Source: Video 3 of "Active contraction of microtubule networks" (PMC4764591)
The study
The authors add Taxol to cell-free Xenopus laevis egg extract, so that microtubules assemble and stay stable, load it into thin microfluidic channels, and study how motor proteins organise the microtubules at large scale.

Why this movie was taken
It is the low-magnification view, made to see the whole channel width after closer views of small regions. There are no cells. The extract contains 2.5 µM Taxol and about 1 µM Alexa-647-labelled tubulin, shown in grey; brightness reports labelled tubulin, both in microtubules and free in solution. Cytochalasin D is present, so there are no actin filaments. No motor inhibitor is mentioned for this movie. Single panel, spinning disk confocal, 2x objective. The channel runs left to right; the standard channel is 1.4 mm wide (vertical in the frame), 0.125 mm high and 18 mm long. Imaging starts about 1 min after Taxol addition. The printed clock (min:s) runs from 00:00 to 45:00 over 136 frames, about 20 s apart. Scale bar 500 µm.

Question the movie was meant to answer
At the scale of the whole channel, does the distribution of the microtubules change over time, and if so how, when and where?

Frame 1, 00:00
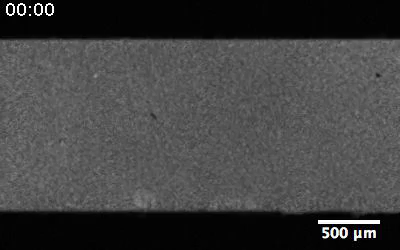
This is cytoplasm without cells: Xenopus egg extract keeps the egg's soluble proteins, including tubulin, motors and ATP-regenerating metabolism, but has no cell boundary. Taxol binds tubulin within the microtubule lattice, promoting assembly and suppressing depolymerisation, so filaments persist and any later rearrangement should come mainly from moving them rather than from rapid turnover. In other work on egg extracts, dynein carries cargo, including other microtubules, toward minus ends and gathers those ends into asters, while kinesin-5 slides antiparallel microtubules apart. With cytochalasin D removing actin filaments, actomyosin contraction is an unlikely source of force. The experiment asks whether such micrometre-scale motor activity adds up to reorganisation across a millimetre-wide channel.

At the start, about a minute after Taxol addition, the extract shows no large-scale order: labelled tubulin fills the channel from wall to wall at nearly uniform density, with only a few slightly brighter patches along one side wall. The close-up shows fine mottling but no distinct asters or bundles. Microtubules are probably just nucleating and still short, but this magnification cannot resolve them, and even brightness cannot separate polymer from free tubulin. This uniform state is the baseline for any later redistribution.

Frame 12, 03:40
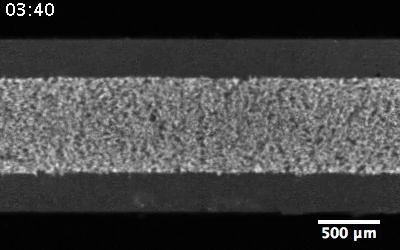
The microtubules have linked into one network that pulls away from both side walls and contracts toward the channel midline. Mottling coarsens everywhere by 00:40, probably as motors gather microtubules into asters or clusters too small to resolve here; narrow gaps are clear at both walls by 01:20. The network then narrows at about 4.5 µm/s, slowing toward 3 µm/s, and by 03:40 spans about 770 µm, just over half its starting width. Both margins have retreated by about 310 µm, so the inward motion is nearly symmetric and argues against simple flow. Total labelled tubulin in view hardly changes while the interior brightens, so polymer is being concentrated rather than lost from the edges. The whole network also starts to slide along the channel, reaching about 0.6 µm/s.

The vacated lanes keep a dim, even signal, probably unpolymerised tubulin in fluid that passes out through the network. The driver is probably dynein clustering minus ends, as Taxol-induced asters in egg extract require dynein (PMC10881172), though this movie does not test it. The wall patches noted earlier stay behind, so they probably adhere to the wall.

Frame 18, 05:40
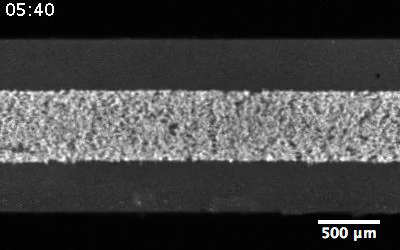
The microtubule network keeps contracting but is clearly slowing: it narrows from about 770 to 570 µm, roughly 40% of the channel width, as the closing rate falls from about 2.5 to 1 µm/s. Both edges retreat about 100 µm, so the contraction is still symmetric. Individual notches and a dark hole can be followed throughout, which means neighbouring clusters stay linked and the polymer behaves as a cohesive gel. The interior keeps brightening, while the vacated lanes stay evenly dim, so little visible polymer is left behind.

The slowing is probably resistance from crowding as filaments pack closer, balancing motor-driven clustering; waning motor activity could also contribute, and width alone cannot separate them. Bright foci line both margins, perhaps because edge clusters are pulled from one side only and compact more.

The network also slides about 90 µm along the channel, fastest near 04:40 at about 0.8 µm/s, while wall-attached patches stay put. It does so almost as one piece, so little of this is lengthwise contraction within view. Slow axial flow or a pull from contraction farther along the channel could explain it. The slide peaks about two minutes after the crosswise closing did.

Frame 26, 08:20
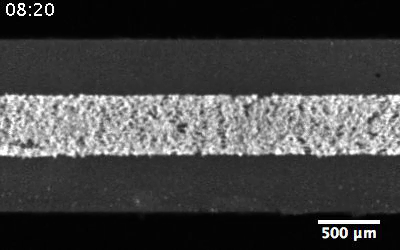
The microtubule gel is approaching a dense state in which it contracts ever more slowly. It narrows from about 570 to 485 µm, roughly a third of the channel width, but about two thirds of that occurs before 07:00. Closing falls from roughly 0.9 to 0.3 µm/s, a gradual decay that fits pulling forces meeting rising resistance as filaments crowd together, although motor exhaustion is not excluded. One margin retreats about 50 µm and the other about 35 µm, so the symmetry is starting to weaken.

The gel brightens as it narrows, which continues to support compaction over polymer loss. The same hole, notches and dark gaps persist while the material around them brightens, so linked clusters are packing closer with little visible rearrangement.

The network also moves another 65–80 µm along the channel, more slowly than before, past fixed wall patches. Spacing between its landmarks shortens little lengthwise, so locally this is mostly translation. Its parallel slowing perhaps favours a pull from contraction elsewhere, but fading axial flow would look similar.

The first small tubulin-rich specks become visible in the vacated lanes, faint and scattered.

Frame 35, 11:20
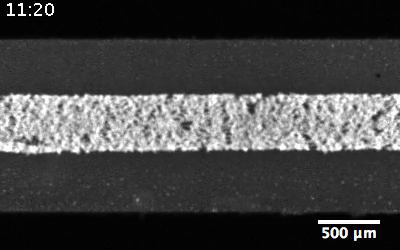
The microtubule gel is nearing its final density: it narrows only from about 485 to 455 µm, and closing averages roughly 0.18 µm/s, half the latest earlier rate. This continued decay, without an abrupt stop, still fits motor-driven pulling approaching balance with crowding.

Contraction no longer looks symmetric. One margin retreats about 35 µm while the other barely moves, and the central hole shifts the same way by roughly half that. A small sideways drift of the whole gel added to symmetric narrowing would explain this, so it need not mean that one side contracts harder.

Most landmarks keep their neighbours, but a gap near the still margin and another near the retreating one gradually darken and enlarge. Local clustering is probably pulling material away from weak links, so some internal rearrangement continues.

Axial movement slows to about 35–45 µm, with landmark spacing nearly unchanged, so it remains mainly translation and its cause is still unresolved. Tubulin-rich specks in the vacated lanes roughly double in number, so labelled tubulin outside the gel is also becoming organised.

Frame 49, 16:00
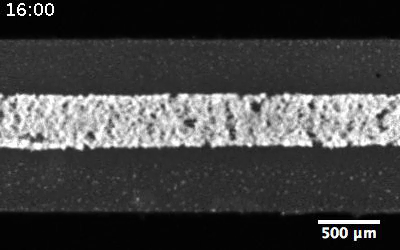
The microtubule gel is creeping toward its dense state: it narrows from about 455 to 420 µm at a nearly constant 0.12 µm/s, about two thirds of the previous average. A slow tail fits motor forces nearly balanced by crowding, and shows that clustering has not stopped. One margin and the central hole again shift the same way while the opposite margin stays put, consistent with the sideways drift of the gel proposed earlier.

Inside, much of the gel brightens and its fine gaps soften, while several larger ones darken and sharpen, and a notch widens at the retreating margin. Linked clusters are probably compacting locally and drawing away from weak connections.

Tubulin-rich specks nearly double in number in the vacated lanes. They may be newly assembled microtubule clusters or tubulin aggregates. Traceable ones drift typically 45–60 µm along the channel, outpacing the gel's 30–45 µm, and those at the wall move slowest, as expected for flow slowed by the wall. This favours axial flow as a contributor. Specks in both lanes also move toward the gel, by about 35 µm on the retreating side and 15 µm on the other. The gel's sideways drift is therefore not a drift of the whole extract.

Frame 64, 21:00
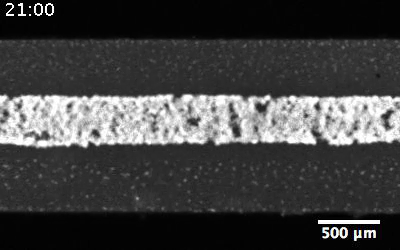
The microtubule gel keeps creeping toward its dense state, narrowing from about 420 to 385 µm at roughly 0.12 µm/s. This is no slower than before, so clustering still outpulls crowding. Both margins now retreat, by about 12 and 25 µm, so the gel's sideways drift has weakened but contraction is still uneven.

The gel's network is mature: every large hole and notch persists, but the slit-like gap near its middle darkens and the notch at one margin widens, while the material between them brightens and its fine pores blur. Linked clusters are probably tightening locally and pulling weak junctions open. Landmarks move about 30–45 µm along the channel, again mostly as translation, while specks in the lanes drift 55–75 µm, so the gel lags behind the fluid.

Tubulin-rich specks become brighter and easier to distinguish, suggesting slow growth or coalescence, perhaps into small asters. They stay sparse within about 100 µm of the gel, yet drift toward it from both lanes, at about 0.04 and 0.11 µm/s, roughly keeping pace with the retreating margins. Thin microtubule links too faint to see, or slow flow toward the gel, could carry them. No speck is seen joining it.

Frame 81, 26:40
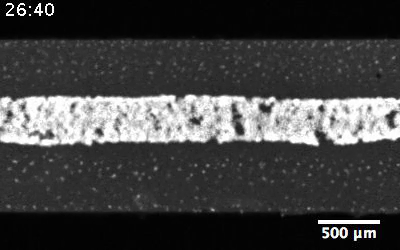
The microtubule gel still contracts, but more slowly: it narrows from about 385 to 360 µm, roughly 0.07 µm/s. Against the nearly constant rates of the last two intervals, this resumed decay fits motor-driven clustering coming closer to balance with crowding, although fading motor activity remains possible.

Strain now gathers at weak junctions. The notch in one margin deepens and the material between it and a hole near the opposite margin thins, so a crack nearly crosses the gel, while the slit-like gap darkens and the blocks beside them brighten. Each block is probably compacting on its own and pulling on its neighbours, but they remain joined. The gel shifts about 20–35 µm along the channel, still mostly as translation.

In the vacated lanes the tubulin-rich specks brighten without thinning out overall. One group of three draws together, from about 110 to 55 µm between its outermost members, which points to coalescence under way rather than growth alone. Microtubule asters pulling on each other would behave like this. Specks also keep drifting toward the gel, now faster than its margin retreats on one side, so the sparse zone beside that margin begins to fill.

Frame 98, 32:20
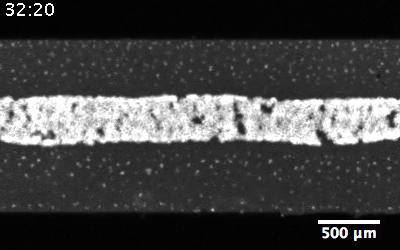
The microtubule gel reaches its narrowest, about 359 µm near 29:20, and then stops contracting; at 32:20 it spans about 362 µm. The last rate would have removed over 20 µm. Motor-driven clustering and resistance from crowding are probably close to balance, although a loss of motor activity would look similar. Fine pores keep fading, so some local rearrangement continues.

The weak junctions hold. The near-crack and the slit-like gap stop widening and begin to shrink, and the blocks beside them stay joined, so the strain proposed earlier is no longer growing.

Motor activity has probably not stopped, because the three tubulin-rich specks that were approaching each other meet and fuse into one three-lobed body by about 31:20. In the study's close-up movie, isolated Taxol asters approach and merge in this way, so the specks are probably small asters, although sticky aggregates could also fuse.

Specks in both vacated lanes drift about 55–65 µm along the channel, while gel landmarks move only about 5–15 µm and wall-attached patches stay fixed. This strengthens the case for axial flow past a gel that is perhaps tethered elsewhere. Specks still drift toward the gel and the speck-poor zone beside it narrows, but none is seen joining it.

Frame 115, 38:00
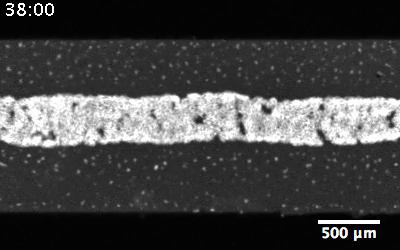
The microtubule gel now expands slowly across the channel. It widens from about 362 to 376 µm, both margins move outward by about 6–7 µm, and all parts of the visible length widen alike. Its interior becomes slightly grainier and dimmer. Total labelled tubulin in view does not fall, so the dimming fits polymer spreading out rather than bleaching. Motor pulling no longer outweighs the gel's resistance; weakening motors, slow swelling or added polymer could tip that balance.

The weak junctions, which had been opening or holding, now close: the slit-like gap shrinks by about 40% and the near-crack narrows. Landmarks upstream of the slit advance about 10–15 µm while those downstream stay put or slip back slightly, so the blocks are pressed together there. Lengthwise shortening over the whole view is under 1%, too little to account for the widening, so compression by axial flow is at most a local contributor.

Tubulin-rich specks still drift about 50 µm along the channel, supporting continued flow. The fused three-lobed speck rounds up into a compact, brighter body, and near the gel another pair draws together and fuses. Small-scale clustering therefore probably remains active while the gel expands.

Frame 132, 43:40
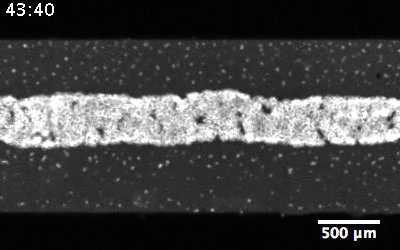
The microtubule gel keeps relaxing outward: it widens from about 376 to 390 µm, as each margin moves out by about 7 µm, at the same slow 0.04 µm/s as before. Its interior dims slightly and looks grainier, while total labelled tubulin in view does not fall, which fits loosening of packed polymer rather than bleaching.

The slit-like gap, the near-crack and several smaller holes keep narrowing or filling in, each major gap losing a third or more of its area. Landmarks just upstream of the slit advance about 5–10 µm and others hardly move or slip back, so there is almost no net translation. Tubulin-rich specks drift about 35–40 µm, some two thirds to three quarters of the previous distance, so axial flow is fading. Gaps closing under a weaker push, together with uniform widening, favour swelling or relaxing tension over flow compression. Motor pulling within the gel may have weakened, letting crowded filaments rebound elastically.

A general loss of ATP fits less well, because neighbouring specks still draw together in the lanes, although passive sticking could do this too. Specks also creep closer to the gel, some to within a few tens of micrometres, but none clearly joins it. The rebound is tiny beside the earlier contraction, so the network remains cohesive and condensed.

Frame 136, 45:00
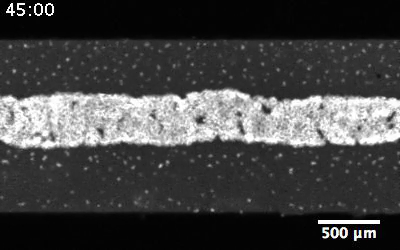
The microtubule network changes very little in these last 80 seconds. Its width goes from about 390 to 392 µm, close to the measurement limit but in line with the slow expansion already under way, and its holes, notches and weak junctions keep their shape and position. Tubulin-rich specks creep typically 5–10 µm along the channel, close to their recent pace, so a weak axial flow continues past a gel that is nearly still.

Over the whole movie, an even, wall-to-wall distribution became one dense, cohesive band slightly over a quarter of the channel width. About 80% of the narrowing came before 05:40, followed by a long, slowing creep to a minimum of about 359 µm near 29:20, and then a slow widening of about 33 µm. The contraction fits motor-driven clustering drawing Taxol-stabilised filaments together until crowding resists further packing. Total labelled tubulin in view stays within about 5%, so the polymer was gathered rather than lost. The motor responsible, and whether its pull later weakens, would need inhibitors to test.

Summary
Taxol keeps microtubules polymerised in this cell-free cytoplasm, so later changes in their distribution mostly reflect movement. At 00:00, labelled tubulin fills the channel almost evenly. Within about 80 seconds, the microtubules behave as one linked network and leave both walls. The network narrows from 1.4 mm to about 770 µm by 03:40 and 570 µm by 05:40, completing about 80% of its contraction. It brightens as it narrows while total labelled tubulin in view stays within about 5%, so polymer is concentrated; the vacated lanes keep a dim signal, probably mainly free tubulin. Contraction then slows to a creep, reaching about 485 µm at 08:20, 385 µm at 21:00 and a minimum of about 359 µm near 29:20. Weak junctions open meanwhile. The network then widens steadily to about 392 µm by 45:00 as its gaps partly close. It also slides along the channel, fastest near 04:40 and almost still by the end. In the lanes, tubulin-rich specks appear, move toward the network and some merge. Motor clustering of minus ends, probably by dynein, which Taxol asters in egg extract require (PMC10881172), would explain contraction, with crowding limiting the final density. This movie does not test either force.

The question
Yes, and the movie answers this clearly for the imaged stretch of channel. The microtubule distribution changes from uniform (00:00) to a single dense band near the midline, slightly over a quarter of the channel width. Network and walls separate by 01:20, and the frames at 03:40 and 05:40 show the main, near-symmetric contraction. The frames from 08:20 to 26:40 show the slow tail, 32:20 lies just after the minimum, and those from 38:00 to 45:00 show slow widening. The answer is only partial on three points: density cannot be measured from brightness that combines polymer and free tubulin, contraction along the 18 mm channel lies mostly outside the view, and the force generator is not identified.

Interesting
1. The network re-expands late: after about 29:20 it widens by 33 µm, or 9%, along its whole visible length, its gaps narrow and one margin becomes wavier. Lengthwise shortening is under 1%, so compression by flow cannot account for it; weaker pulling, elastic rebound or swelling could. I am confident of the change, but not of its cause. Adding ATP or a dynein inhibitor late would help separate these.

2. Tubulin-rich specks appear in the vacated lanes from about 08:00, multiply until about 21:00 and keep brightening, then become fewer after about 32:00. Three fuse into one by about 31:20 and others follow, and specks in both lanes drift toward the network. They are probably small asters, as isolated Taxol asters in the study's close-up movie also merge. The mergers and drift are clear; what carries the specks is not. High-magnification imaging with minus-end markers, with and without dynein inhibition, would test this.

3. Cracks open between cohesive blocks during the slow creep, then partly close without the network breaking. In another network of the same study, a similar weak point thins and tears right through, so the junctions here come near failure but recover. I am moderately confident. Photobleached grids could map strain, and laser cuts could test tension.

